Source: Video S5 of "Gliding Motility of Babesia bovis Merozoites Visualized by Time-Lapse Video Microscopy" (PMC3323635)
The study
The authors film GFP-expressing B. bovis (Texas strain), a parasite of cattle red blood cells, in culture on glass slides, to follow how the merozoites behave outside and inside bovine red blood cells.

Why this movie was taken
To follow the red cell membrane during encounters with parasites. Parasites express GFP (green). Fresh bovine red cells were stained with the membrane dye PKH26 (red) and added to unstained infected red cells; parasites and infected cells were not given the dye, so red signal comes from the membrane of the added cells. Single panel: confocal fluorescence over the transmitted-light image (grey), no drug mentioned, room temperature. Recording was at about one frame per second (0.8-1.5); the video is said to play at 15.4x real time. No clock is visible. The first frame is a wide view and the last a closer one; both carry a 7.5 µm bar, which seems to fit only the closer view.

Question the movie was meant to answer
What happens to the labelled red cell membrane around a parasite, where, and when?

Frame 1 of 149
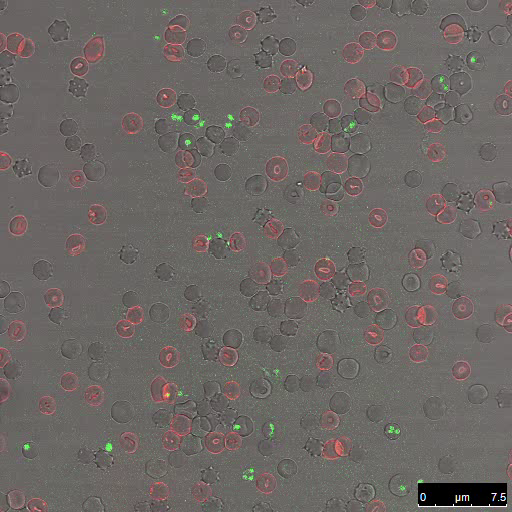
The system is *Babesia bovis* living in cattle red blood cells. From other work on *Babesia* and its relatives, a free merozoite attaches, turns its apical end to the cell, secretes adhesive proteins and drives itself in with an actomyosin motor. The host membrane folds in around it as a vacuole, which *Babesia* soon loses, leaving the parasite in the cytoplasm to divide, typically into a pair, and exit. PKH26 sits in the lipid bilayer of the added cells only, so it can show whether that membrane is indented, wrapped around the parasite, carried inward or shed.

At the start, parasites occupy several states. Some GFP-positive parasites lie within undyed cells, the original culture hosts, singly or as small groups; others cluster outside or against cells, probably after recent exit. Most dyed cells carry no GFP, but a few touch parasites, and one low in the close-up has GFP overlapping its dyed membrane with more parasites just outside. A single image cannot separate attachment from entry.

Many parasite-free dyed cells already show central rings or slits of PKH26, probably the dimple or a fold of the disc, so an internal dyed loop alone is not evidence of invasion. Some undyed cells are spiky, indicating stressed membranes.

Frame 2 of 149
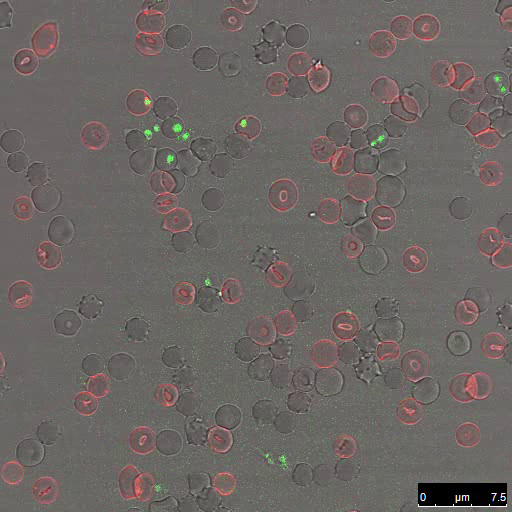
Free merozoites have now engaged two dyed cells. Two parasites lay just outside a dyed cell that rests on an undyed neighbour; that spot is now empty, and one compact GFP body sits within that cell's outline, at the margin facing where they had been. A second, round dyed cell, GFP-free before, now has a parasite set into its edge. Nearby undyed hosts keep their GFP, so these parasites more likely came from the free pool than from those hosts.

PKH26 signal overlaps both GFP bodies, clearly above what a parasite inside an undyed host shows, so host membrane probably already lies against or around them. In the first cell the rim is notched beside the parasite, as if entry were still under way; a parasite pressed onto the surface could look similar, and the moment of contact fell between the frames. Some undyed cells have also shifted or left, so more than a second or so probably passed.

Beside the spiky cell lower down, a parasite touching a dyed cell has gone without leaving GFP inside it, so contact did not visibly lead to entry there.

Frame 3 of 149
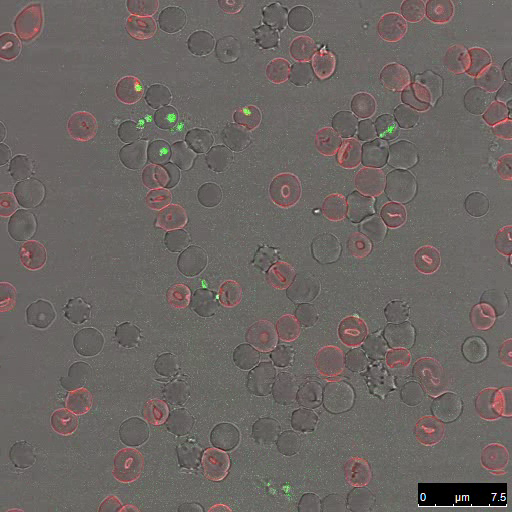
The two parasite-bearing dyed cells keep their GFP bodies, which favours firm association over a brief touch. In the round cell the parasite stays set into the margin, with PKH26 heaped beside and over it. In the cell resting on an undyed neighbour, the parasite has tilted and lies just inside the flattened upper rim, with a patch of PKH26 on its outer side. Dye still overlaps both GFP bodies and not those in undyed hosts, so host membrane is probably indented around each merozoite. No closed coat is resolved, and a parasite above or below the cell could look similar.

Elsewhere, a parasite persists where a dyed cell meets an undyed one in the lower cluster, and another sits on the undyed cell beside it, without visible entry.

Several cells in one band of the field look stretched or have doubled edges, including a parasite-free dyed cell whose inner ring is drawn into a curve. The field moved while that band was scanned, so this says nothing about cell elasticity, and the general cell enlargement is the view zooming in.

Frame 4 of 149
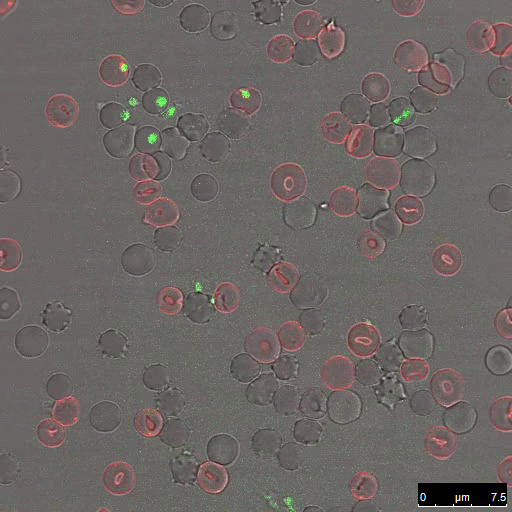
The two dyed cells keep their parasites in nearly the same places, so both encounters are holding. In the round cell the merozoite sits in the margin with PKH26 concentrated beside and over it, and in the other it lies obliquely under a flattened stretch of rim with a dyed patch at its outer end. Host membrane folded in around a merozoite would look like this, but a complete wrap cannot be traced.

Outside the dyed cells, one parasite has shifted along the edge of an undyed cell while another remains in the gap nearby; gliding or drift could do this. The parasites where a dyed and an undyed cell meet have not visibly entered. In an undyed host, elongated GFP still spans the cell, perhaps a pair of daughters lying end to end.

The parasite-free dyed cell that had looked stretched is round again with its usual inner ring, as are the neighbours stretched with it, so no cell changed shape there. An undyed cell has come up against a dyed one without any parasite involved, so drift alone also makes contacts.

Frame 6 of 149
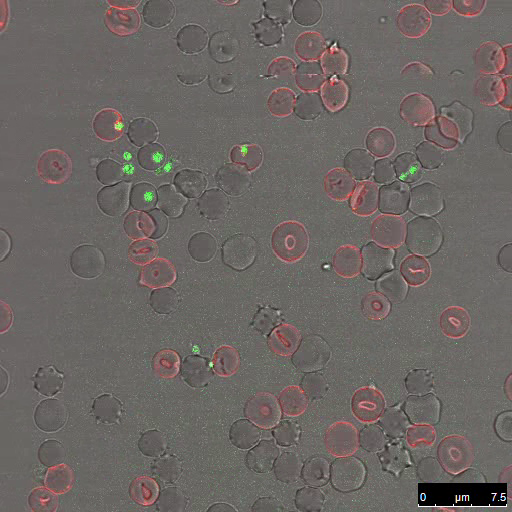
The dyed cell resting on an undyed neighbour is being deformed where its parasite sits. Its GFP body spans the upper margin, and the rim there, flattened or notched in the preceding frames, dips clearly inward in frames 5 and 6. A merozoite pushing through and drawing the membrane in with it would do this, and the PKH26 overlapping its GFP fits membrane carried along. Entry therefore seems to be in progress rather than finished. A second dent on the opposite side faces the undyed neighbour and probably comes from that contact.

The other parasite-bearing dyed cell stays round, with bright PKH26 beside and over its GFP, so local membrane accumulation can persist without gross deformation of the cell. Neither parasite has a resolved closed coat.

The free parasites remain clustered beside undyed hosts without visible entry. A large dyed cell loses its undyed neighbour while keeping its central ring, showing that red cell contacts also break by drift. The repeated cells near the top reflect field movement during the scan, not new arrivals.

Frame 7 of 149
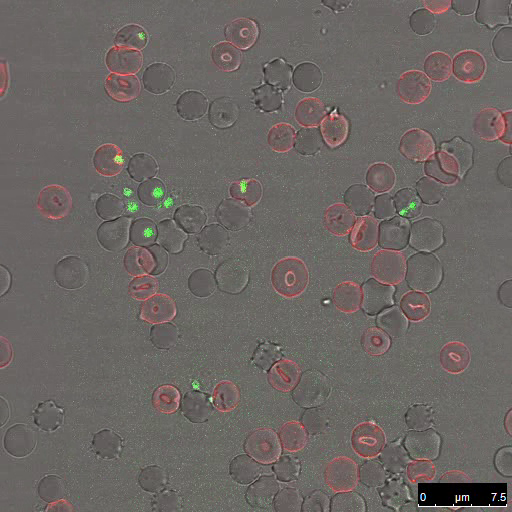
The parasites keep their positions relative to the red cells, so no new invasion starts here; the common downward shift of all the cells is the field moving. In the indented dyed cell, the GFP body is longer and reaches from the upper margin into the cell outline, at right angles to the rim, which is still depressed around it. A merozoite partway through entry would look like this, though one that has turned or sits at another depth could too. The rounder dyed cell still has PKH26 concentrated beside and over its parasite, without a traceable closed coat.

In the lower cluster, GFP at the contact between an undyed and a dyed cell is weaker but still detectable, and none appears inside either cell. A small focus change would do this, and it gives no sign of entry.

Loose undyed cells drift, two of them coming into contact, while the parasite-associated group stays together. In one undyed host the paired GFP bodies persist, still consistent with two daughters.

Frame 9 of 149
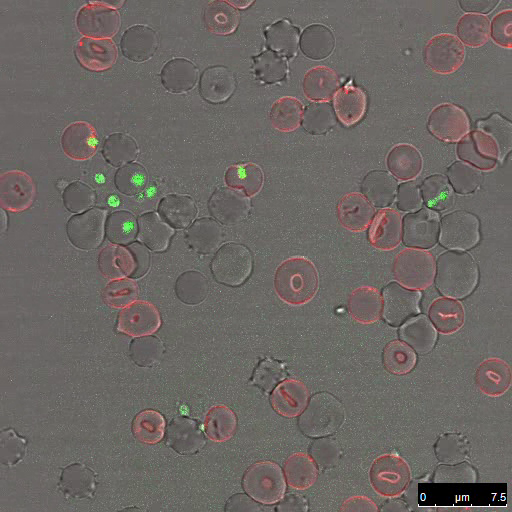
The round dyed cell now looks as if it holds its parasite in a pocket at the rim, rather than freely inside. The GFP body sits across the margin, and PKH26 continues from the rim inward along its cell-facing side. Host membrane indented around a merozoite during entry, or under one firmly attached to the surface, would look like this, although the outer side shows no dyed cover and the parasite could be partly above the cell.

The other infected-looking cell keeps its GFP lengthwise across its depressed upper margin, as expected of a merozoite still entering. Its deepest dent faces the undyed neighbour, so that contact probably explains part of its shape.

One free parasite has moved about a micrometre away from its companion, into the gap toward an undyed host; slow gliding or drift could do this. In the lower cluster, GFP is still detectable outside the dyed cell, supporting persistent contact without entry. The two undyed cells that had met have separated, so that contact was passive and weak.

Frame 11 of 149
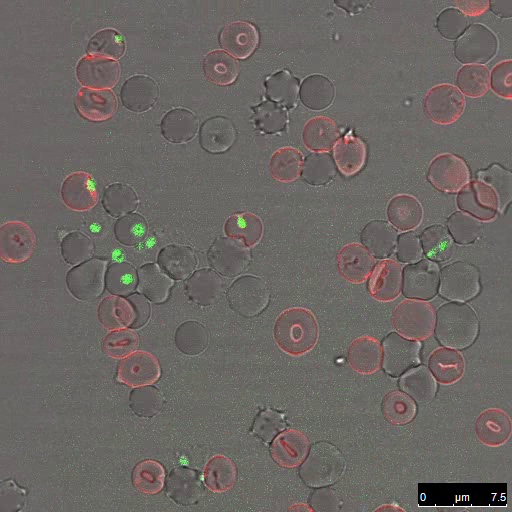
In the dyed cell resting on an undyed neighbour, the parasite is moving inward through the rim. The bulk of its GFP now lies below the upper margin, and what crosses the margin has narrowed to a neck containing both GFP and PKH26, at the bottom of a rim that is still dented. That fits the last part of a merozoite, and the host membrane drawn in behind it, passing through a shrinking opening. A change in focus could alter the picture somewhat. The lower dent persists, so it belongs to the contact with the neighbour.

In the round cell, by contrast, the parasite has shifted along and outward on the rim, and less PKH26 overlaps its GFP. Strong PKH26 remains along the flank it is leaving, so the membrane there stays folded while the parasite moves.

One free merozoite has reached the edge of an already infected undyed host, while its companion has moved away, so gliding or drift is separating them. Field movement has brought another dyed cell with peripheral GFP into view; its entry, if any, was not recorded.

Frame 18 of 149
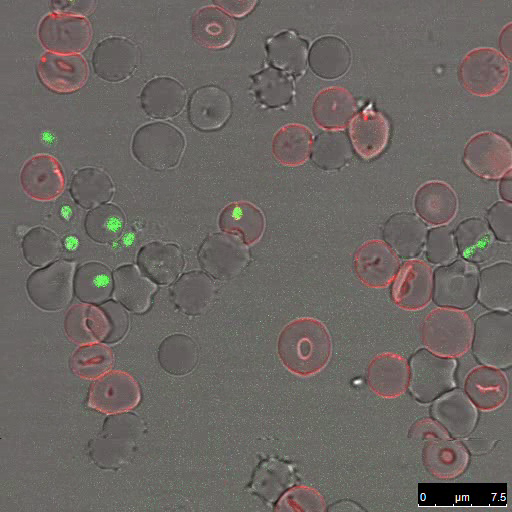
The two encounters now end differently. At the round dyed cell the merozoite slides along the margin and comes away over about three seconds (frames 13-16), so this encounter fails. The PKH26 overlapping its GFP fades to the level of parasites in undyed hosts as it leaves, so it takes no detectable host membrane with it. The red cell stays intact, but a bright PKH26 band persists along the flank where the parasite sat, probably membrane folded there that has not relaxed. An aborted invasion or firm surface attachment fits; many *B. divergens* merozoites also deform and grip a cell without invading (PMC6148197).

In the other dyed cell the opening appears to close. The dented rim rounds up from about frame 14, while the parasite, now below it, stays joined to the rim by a thin thread with GFP and PKH26. This fits completed entry, with the host membrane drawn to a neck behind the parasite.

One free merozoite has left the infected undyed host for the edge of another undyed cell, without visible entry.

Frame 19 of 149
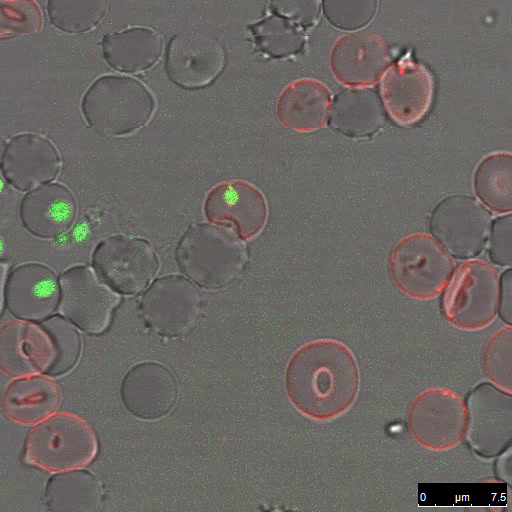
The dyed cell that kept its merozoite now looks invaded. The rim above the parasite is smooth and continuous, and the GFP body hangs just beneath it from a short tapered tail that meets the rim, where GFP and PKH26 overlap. A merozoite inside, still tethered by the membrane drawn in behind it, fits best; one lying on the cell's upper or lower face could look similar but would not obviously make a tail. PKH26 overlaps the whole GFP body, several times more strongly than in a parasite inside an undyed host, so host membrane probably surrounds or closely covers it, although a complete ring is not clear in this single frame.

The deep dyed fold in this cell remains on the opposite side, against the undyed neighbour, again pointing to cell contact rather than the parasite as its cause.

The apparent growth of all cells is the view zooming in, which leaves the detached merozoite and its former cell out of sight. Beside the infected undyed host, the bright and dim free parasites have not visibly entered or moved away.

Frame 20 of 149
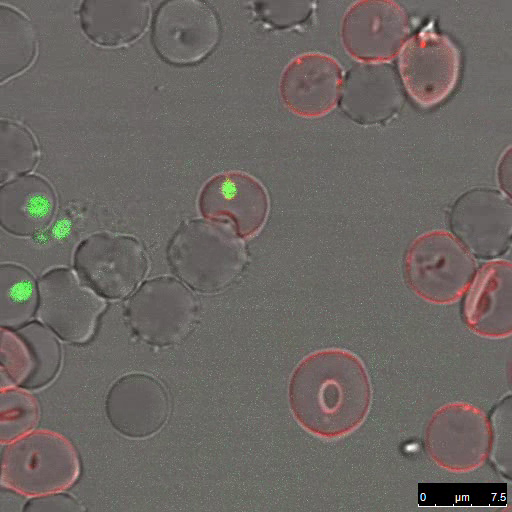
The system is essentially unchanged over this step, since the wider spacing of the cells is only the view zooming in further. The parasite-bearing dyed cell still holds its merozoite about 1.2 µm beneath the upper rim, and the PKH26 outline above it stays round and unbroken. The narrow PKH26-positive tail between the GFP body and the rim persists, so the parasite appears to remain tethered at its likely entry site by a neck of host membrane. PKH26 also covers the GFP body itself, which fits a membrane wrap carried in with the parasite, though dyed membrane above or below could add to it.

The dyed fold against the undyed neighbour also persists, as expected while those two cells stay pressed together. The bright and dim free merozoites remain beside the infected undyed host, with no sign of entry.

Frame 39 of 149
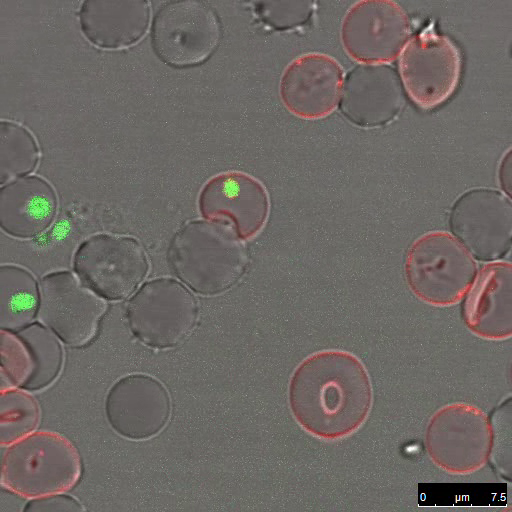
The merozoite in the dyed red cell stays put for roughly 20 seconds, wrapped in host membrane. PKH26 forms a border around its GFP outline, about five times brighter than the dye haze in the rest of the cell, while a parasite in an undyed host has none. This is best explained as a vacuole made from the red cell membrane, as also seen with PKH26 around freshly entered *B. divergens* (PMC6148197). The border shows best when successive frames are combined, so it looks broken in any one. A narrow dyed neck still joins it to the closed rim, so the vacuole may not have come free of the entry site. The GFP outline becomes rounder, in line with the rounding known after entry, but a small turn would look the same.

Inside an undyed host, the parasite shifts about a micrometre away from the upper end of the cell and reorients toward crosswise, while the host barely moves, by its own motility or by passive tumbling.

The two free merozoites remain beside the other infected host without entering. Several undyed cells show fewer spikes, from shape recovery or a slight focus change.

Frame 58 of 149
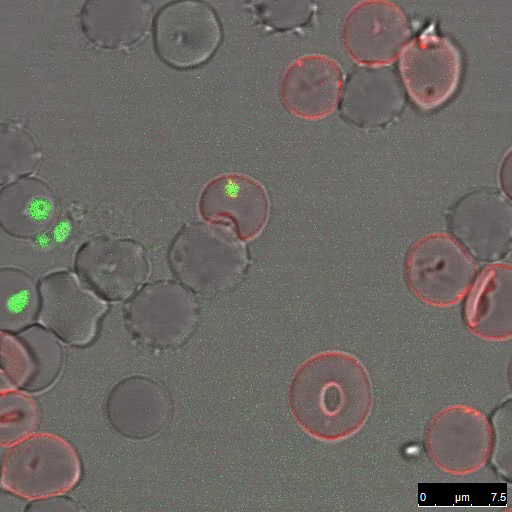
The merozoite in the dyed cell remains about 1.1 µm beneath the same stretch of rim for another 20 seconds, as expected of a parasite that is inside and no longer driving inward. PKH26 still covers and borders it, and a short neck of GFP and PKH26 still points to the rim, so the host membrane around it is neither lost nor clearly cut free. Its GFP area becomes smaller and more ragged. Focus has drifted at the same time: spikes reappear on several undyed cells and the dim free merozoite brightens without moving. So the shrinking GFP need not be a change in the parasite, and last interval's loss of spikes was probably focus rather than recovery.

In the lower undyed host, the parasite rocks between crosswise and oblique and ends more steeply tilted, while its host stays still. This back-and-forth fits tumbling or intermittent motility better than directed travel. The free pair still does not enter the neighbouring infected host, and the fold in the dyed cell is unchanged.

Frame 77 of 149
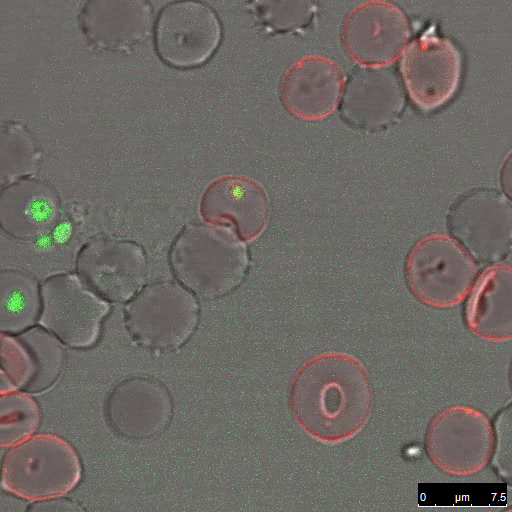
The merozoite in the dyed cell appears to come free of its entry site. The thin dyed thread between it and the rim is last seen around frames 66-70, as the parasite steps about 0.3 µm farther inward, and it is gone by about frame 73. The parasite then lies about half a micrometre from where it was, mostly to one side, under an unbroken rim. A vacuole pinching off from the red cell surface would look like this, although the thread could also have left focus. PKH26 persists over the parasite, with a faint crescent on its rimward side.

Its GFP contracts to a smaller, dimmer patch while parasites nearby stay bright, so general bleaching is unlikely and a shift out of the focal plane is more probable. The fold against the neighbour is unchanged.

In the lower undyed host, the parasite moves toward one side and back and changes outline. Around the middle it touches the edge of the field and is partly cut off, so the shift is firmer than the shape change. The free pair has still not entered its infected neighbour.

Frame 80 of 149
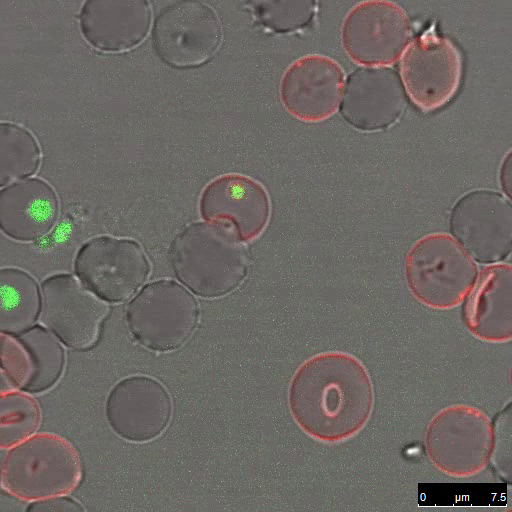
The merozoite in the dyed cell is still there, and its GFP recovers a little. It now forms a fuller, more even, compact patch in the same position under the closed rim. That weakens GFP loss as the reason for last interval's dimming; a parasite slipping partly out of the focal plane fits better. PKH26 still covers and borders it, well above the level on parasites in undyed hosts, so host membrane has stayed with the parasite now that no thread to the rim is visible. The fold against the undyed neighbour is unchanged.

A focus step in the last frame sharpens many cell rims, makes spikes fade on several undyed cells, dims the smaller free merozoite and fills out the GFP in the upper host. These are not cell responses.

In the lower undyed host, the parasite moves at least half a micrometre away from the neighbouring cell while its host stays put, until the edge of the field cuts part of it off. This extends its intracellular shifting, active or passive. The free pair has still not entered.

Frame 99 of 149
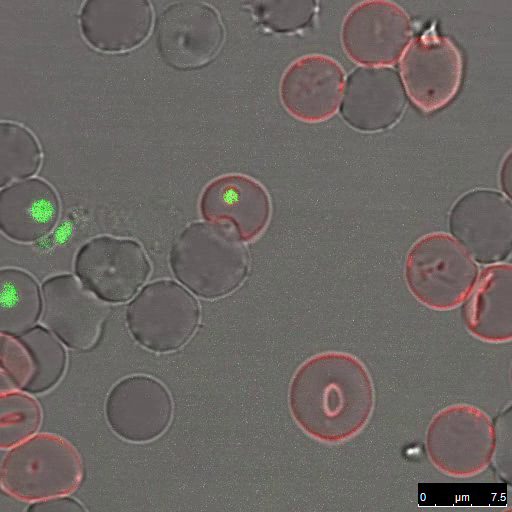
The merozoite in the dyed cell moves deeper and across, which supports an internal parasite no longer held at the rim. Its GFP body first sinks, then travels sideways, ending about 0.8 µm from where it was and 1.6 µm below the rim instead of 1.2 µm, while the cell outline and the fold against the undyed neighbour stay put. A parasite in a free vacuole could be carried or tumble like this, or move itself; sliding over the cell's upper or lower face remains possible.

The PKH26 border travels with it. Besides closely edging the GFP, it forms a crescent standing off on the rimward side, as if the parasite sat off-centre in a slightly roomier vacuole. Dyed membrane above or below could contribute, but a fixed patch of cell membrane would not follow the parasite. The rim shows no reopening.

In the lower undyed host, the parasite shifts up and back by more than half a micrometre. The edge of the field now cuts it off, so its outline says little about tilt or rounding. The free pair still has not entered.

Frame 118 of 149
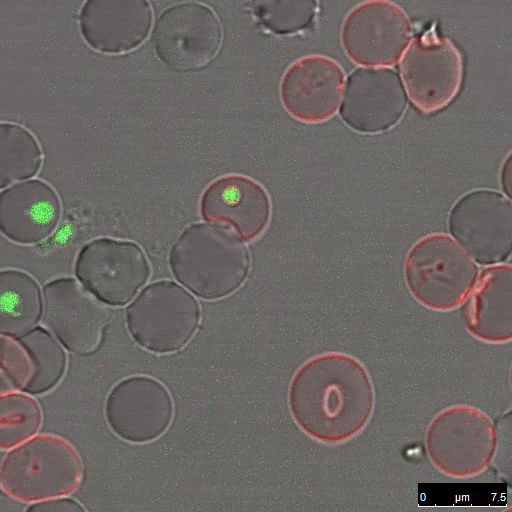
The host membrane around the merozoite in the dyed cell becomes easier to see as a separate layer. Its GFP body stops drifting inward and comes back slightly toward the rim, while the PKH26 border, present all along, now extends a little beyond the GFP on most sides as a nearly continuous ring, separate from the closed rim. In transmitted light a dark outline also closes around the parasite at the end. Membrane carried in at entry and kept as a vacuole best explains this, with the parasite perhaps filling it less tightly. The ring is grainy, and a slight change in focal depth could account for some of the gain. A dimple closed around a parasite on the cell's face is less likely but not excluded. *Babesia* is known to leave its vacuole after entry (PMC6148197); no such loss is visible yet.

In the lower undyed host, the parasite moves back by about half a micrometre. It is partly outside the field, so its outline cannot be read. The free pair still does not enter.

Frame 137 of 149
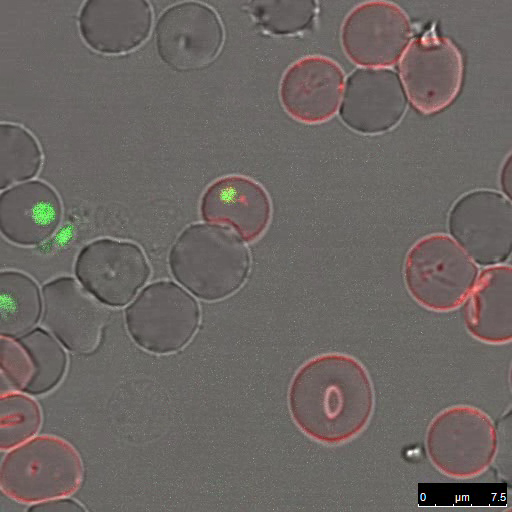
A clump of host membrane appears beside the merozoite in the dyed cell. From one frame to the next (118-119) a PKH26 clump, absent before, lies about 1.5 µm from the parasite's centre on its inward side; it then touches the parasite, fades from view midway and is distinct again at the end. Over the same step the layer standing just outside the GFP becomes less clear, but PKH26 still borders the parasite about as strongly as before, so most of the coat has not gone. A piece of vacuole membrane may have budded off, or the vacuole may be starting to break up, in line with *Babesia*'s known vacuole loss. A membrane remnant coming into focus would look the same. The rim and fold stay intact.

An undyed cell without GFP loses about half of its rim contrast within one frame (123-124) and fades to a faint outline of the same size. That fits haemolysis to a ghost. It follows just after a pale, drifting undyed cell passes within about a micrometre, so contact may have triggered it, or the timing is coincidence.

In the lower undyed host, the parasite passes farther out of the field. The free pair still does not enter.

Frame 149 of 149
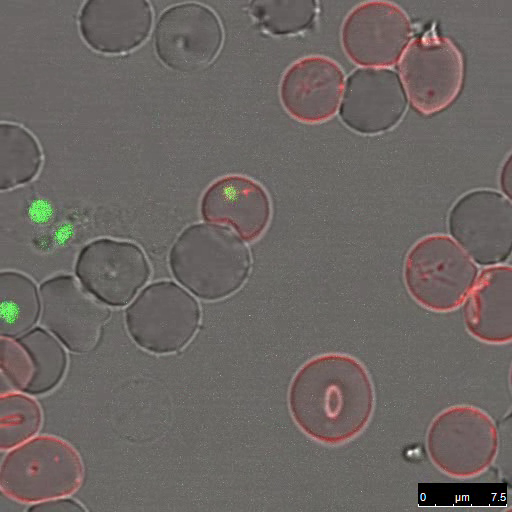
The infected undyed host beside the free pair lyses abruptly: between two consecutive frames (137-138), about a second, its contrast and distinct rim vanish, as expected when haemoglobin escapes through a ruptured or leaky membrane. Its parasite stays bright, round and almost in place for the remaining ten seconds or so, so it has kept its GFP and probably its own membrane, perhaps within a faint ghost. Parasite-driven rupture before exit is possible, but the earlier lysis of a GFP-free cell makes general fragility equally plausible.

In the dyed cell, the PKH26 clump wanders independently of the parasite, up to about 1.8 µm from it and close to the rim at 145-146, then ends as a short streak about 1.3 µm away. It is therefore a separate piece of membrane. PKH26 over the parasite itself has not dropped, although no ring can be made out around the shrunken GFP patch. The ring was also unclear when the GFP dimmed earlier, so focus may explain this. Part of the vacuole may have detached, but its complete loss is not shown.

In the lower undyed host, the parasite shifts again, partly back into the field.

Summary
*Babesia bovis* merozoites must enter a red cell to multiply. Other work shows that the host membrane folds around the entering parasite as a vacuole, which *Babesia* later leaves (PMC6148197).

Times assume about one frame per second, though the first frames, taken during zooming, may be less regular. Between frames 1 and 2, parasites engaged two dyed cells. One sat in a pocket at the rim of its cell, slid along it and came away at 13-16 s without detectable PKH26, leaving a dyed band behind. The other crossed a depressed rim at 5-10 s, narrowed to a neck at 11-13 s and lay under a rounded-up rim by 14-18 s. PKH26 bordered it from then on, and a thin dyed thread held it to the rim until about 70 s. It then moved to one side and, at 80-99 s, 0.4 µm deeper. At 119 s a separate PKH26 clump appeared beside it and wandered off, while the cell stayed intact.

Parasites in undyed hosts shifted and turned. Two undyed cells lysed after 118 s, one of them infected.

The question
Largely answered for one cell. Host membrane was drawn in at the rim with the entering merozoite (5-13 s), closed behind it (14-18 s), stayed tethered to the rim for about 50 s and surrounded the parasite as a dyed border, probably a vacuole, that moved with it. The border was clearest at about 110-118 s but was present far earlier. Parasites in undyed hosts, and the merozoite that detached, had no such signal.

Whether the vacuole then breaks down is not settled. The clump from 119 s is a separate piece of dyed membrane, but PKH26 over the parasite did not fall by 149 s, and the ring blurred only when the GFP also dimmed. A single focal plane cannot exclude turning, focus drift or a surface dimple.

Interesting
1. The failed merozoite (frames 11-17) left PKH26 concentrated where it had sat and took none away. This could be an aborted invasion leaving a membrane fold that is slow to relax. I am sure of the detachment, less sure of the cause. Fast z-stacks, with and without an actin inhibitor, would test it.

2. The dyed thread to the rim outlasted closure of the rim by about 50 s, and the parasite shifted only as it disappeared. Pinching off of the vacuole may be slower than entry. The thread is a few pixels wide and could have left focus, so I am moderately sure. Faster, finer z-stacks of more invasions would test it.

3. An infected host lost its contrast within about one second (frames 137-138), yet its parasite stayed bright and in place for ten more. In the study's Video S3, merozoites leave within a few frames of their host's lysis. I am confident of lysis, but not that the parasite caused it, because a GFP-free cell also lysed (123-124), just after a drifting cell passed close by. Lysis rates in infected and uninfected cells, with and without illumination, would test this.

